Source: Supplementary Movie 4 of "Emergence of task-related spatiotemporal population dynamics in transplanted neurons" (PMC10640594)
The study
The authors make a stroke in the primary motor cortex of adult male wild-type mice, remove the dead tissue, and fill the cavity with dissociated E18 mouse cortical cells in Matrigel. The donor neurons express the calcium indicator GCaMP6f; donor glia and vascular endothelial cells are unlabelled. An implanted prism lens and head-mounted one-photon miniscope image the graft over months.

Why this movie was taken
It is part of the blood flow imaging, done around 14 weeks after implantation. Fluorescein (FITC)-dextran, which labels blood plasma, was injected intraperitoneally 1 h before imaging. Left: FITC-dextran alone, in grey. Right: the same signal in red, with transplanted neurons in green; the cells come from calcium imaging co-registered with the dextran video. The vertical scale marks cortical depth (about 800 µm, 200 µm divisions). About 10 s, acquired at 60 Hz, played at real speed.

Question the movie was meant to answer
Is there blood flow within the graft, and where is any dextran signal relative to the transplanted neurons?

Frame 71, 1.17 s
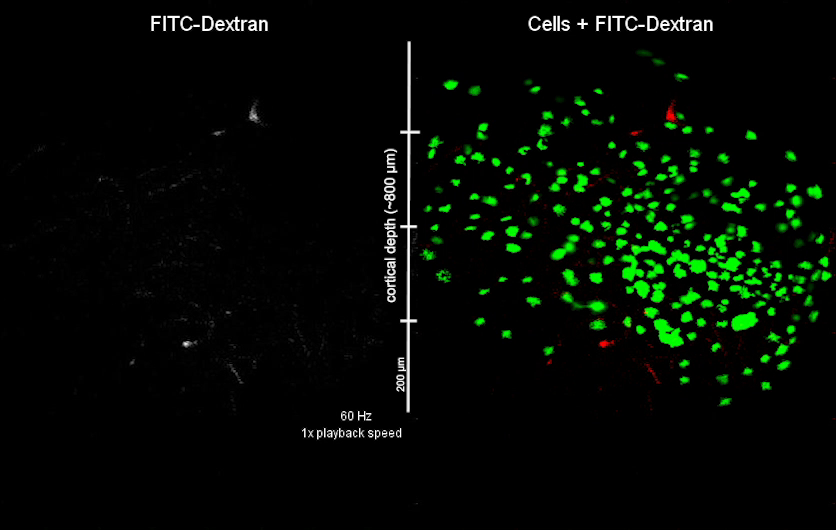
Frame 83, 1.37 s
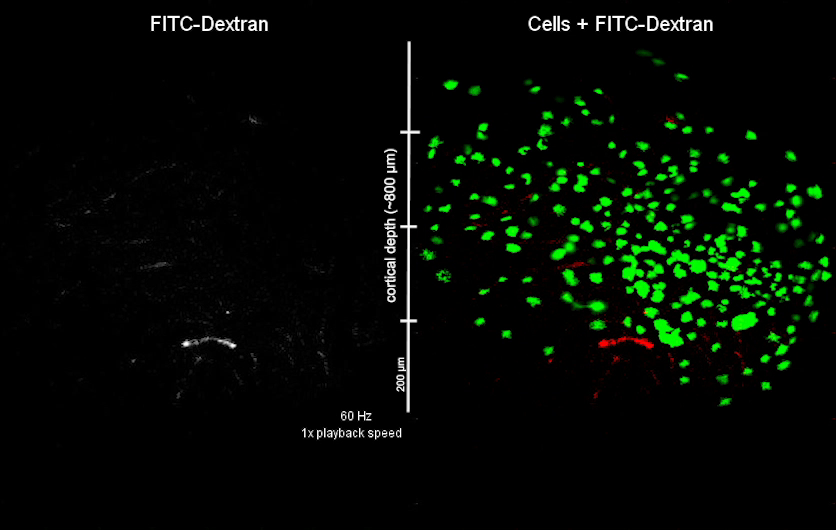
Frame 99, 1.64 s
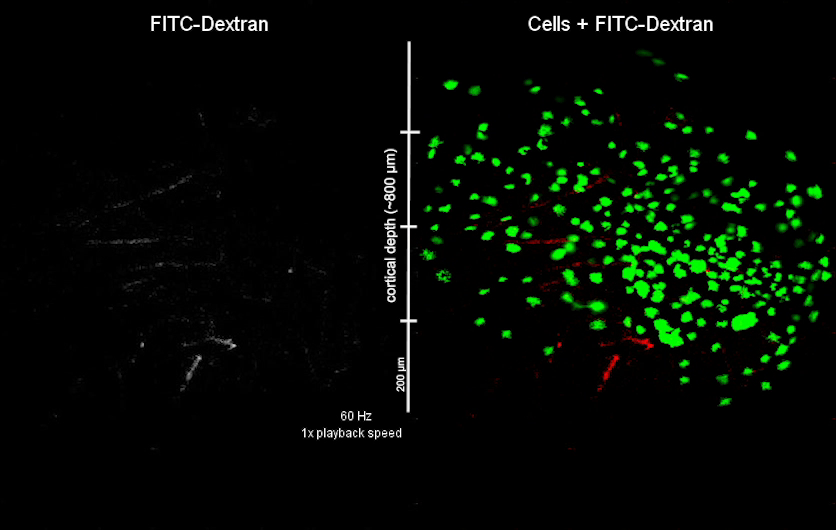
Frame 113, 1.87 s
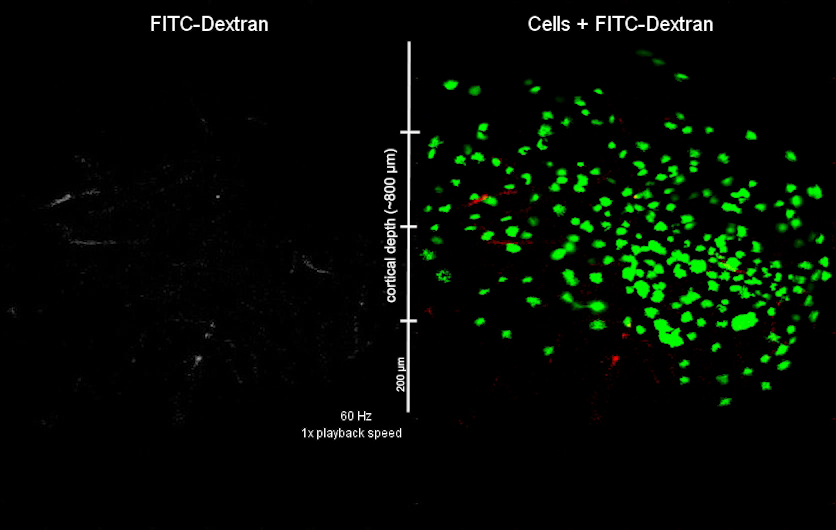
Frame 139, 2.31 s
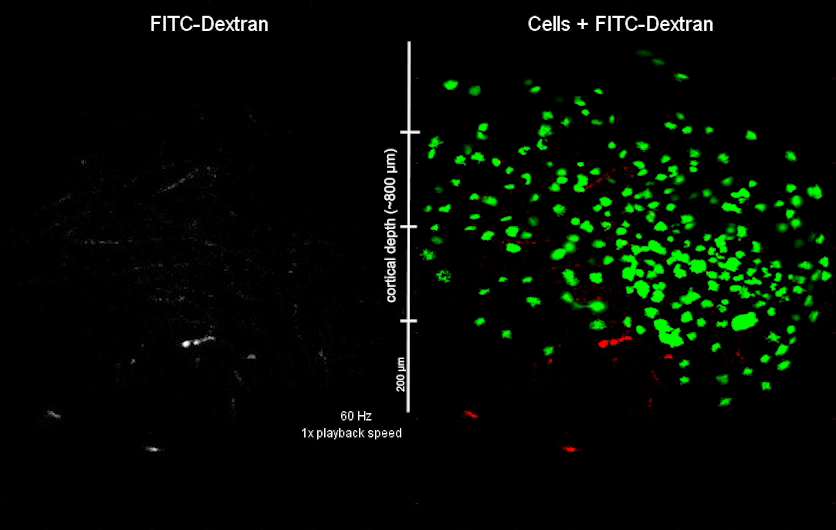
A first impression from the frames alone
One capillary-like arc alternates between near-empty and long, unbroken plasma columns at irregular intervals. Seen: four strong fillings begin near 1.17, 2.24, 3.84 and 9.03 s. Each lights about 110-120 µm almost without gaps and drains in the same direction, and there is no strong filling between about 4.2 and 9.0 s. Single-file red-cell traffic usually gives short gaps, so plasma columns this long imply long stretches with few or no red cells. Inference: red cells may be diverted at an upstream fork (plasma skimming), or a brief plug or stall may release a cell-free column. If so, the neurons beside the arc receive plasma but little oxygen during each column.

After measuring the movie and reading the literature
Long plasma columns: three of four are smoothing
One small vessel in the graft really does flash with dye-labelled plasma in four rare fillings, but a hidden 10-frame running average stretches short bursts into long solid columns in three of them, while the first and longest filling may be truly long and cannot be settled from this movie.

In the deep part of the graft, one short arc-shaped vessel flashes bright with dextran-labelled plasma and then goes dark. That is real. Four of four strong fillings, entering at 1.19, 2.23, 3.88 and 9.04 s, run left to right at about 0.6-1.0 mm/s and drain the same way. Nothing comparable occurs between about 4.2 and 9.0 s.

The reported point was that each filling is a long unbroken plasma column, too long for ordinary red-cell traffic. One result favours that and comes first. Filling 1 is fitted best by about 20 frames of plasma at 30 of 30 positions, and one long column beats two short bursts at 9 of 15 positions. I had read it as two bursts; their spacing equals the averaging window, so I withdraw that. It may be a genuine column of about 180-245 µm.

For the other three fillings the length is mostly made by processing. The movie is called raw 60 Hz data, yet brightness changes are reversed exactly 10 frames later. This is the strongest reversal at 48 of 52 arc positions and 3659 of 6035 vessel pixels, is the same at every frame phase, and has no counterpart in the paper's three other movies. It is the signature of a 10-frame running average, which at 0.75 mm/s stretches an instant pulse to about 125 µm, essentially the reported length. Allowing for it, fillings 2-4 last about 6, 6.5 and 4.5 frames, and only 3 of 90 position fits reach 9 frames. I infer bursts of about 50-85 µm. Filling 3 is the least clean. Whether each burst contains separate streaks is only suggested, because simulated noise can create false pairs.

The darkness between fillings is not evidence of an empty vessel. About half of all vessel samples sit at the display floor, so steady, red-cell-rich flow could look black. Plasma skimming, stalls and low oxygen near the vessel are therefore untested, not refuted. Testing them needs the unaveraged recording or labelled red cells.

What remains is modest: one vessel, brighter than nearly all others and in about the top tenth for burstiness. In 978 capillaries of awake mouse cortex, red-cell flux runs from about 2 to 154 cells/s, line density falls to 8.6% and mean speed is 0.71 mm/s, so uneven traffic at this speed is ordinary. The paper shows the arc in Fig. 6 as one vessel among many, without its timing, and the supplementary figures do not cover blood flow. The practical lesson is not to read column length from this movie.

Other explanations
1. Truly long (over 100 µm) cell-poor column. Filling 1: about 0.5 (FOR: 20-frame width at 30/30 positions, one column preferred at 9/15; AGAINST: two bursts preferred at 5/15, visible mid-dip at position 190). Fillings 2-4: about 0.15 (AGAINST: 9 or more frames at 3 of 90 positions).
2. Plasma skimming at an upstream fork, as the cause of the rarity. FOR: the arc is in about the top tenth for burstiness (10.6% of 1170 other vessel pixels reach its median). AGAINST: no fork was followed; a spot at (153,449) leads by about 8 frames at modest correlation. Untested; about 0.2.
3. Brief plug or stall releasing a cell-free column. FOR: filling 1 if truly long; possible dark middles. AGAINST: no halted front seen; speed during fillings is ordinary; clipping hides flow in between. Untested; about 0.15.
4. Dye-laden cells or particles. FOR: unusually bright (peak 185 against median 66). AGAINST: dimmer moving streaks of the same kind fill other vessels. About 0.1.
5. Focus or motion artefact. AGAINST: ordered travel in 4 of 4 fillings. Below 0.03.

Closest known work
PMC6636997 (opened in passages), nearest known: awake mouse cortex, 978 capillaries, red-cell flux about 2-154 cells/s (mean 41.5), line density 8.6-64.4%, speed 0.11-3.63 mm/s (mean 0.71). Same: arc speed lies in this range, and sparse red-cell traffic is normal. Differs: uninjured cortex, cells resolved. Left as new: only that one graft vessel flashes brightly and rarely, cause unknown.
PMC9036719 (opened in passages): miniscope at 60 Hz with FITC-dextran after cortical injury; dark moving red-cell streaks used for speed. Same method; differs in having no graft.
PMC6750893 (opening lines only): red cells at cortical capillary forks; relevant to skimming, untested here.
PMC12340613 and PMC10495839 (opening lines only): capillary stalls; no stall is shown here.

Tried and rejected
My earlier claim that filling 1 is two short bursts: withdrawn (5 of 15 positions for, 9 against). Solid pairing of streaks as proof: reduced to suggestive after false-pair simulations. Keyframe cycle as the cause of lag 10: rejected, no phase dependence. Duplicate frames: none. Periodic drive: no dominant line. Fit quality as the window estimator: not decisive at 6-8 frames. Single-streak speeds scatter 0.46-1.43 mm/s and were not used. Upstream source by lagged correlation: one modest candidate only. Faint streaks between fillings: hardly above the null.

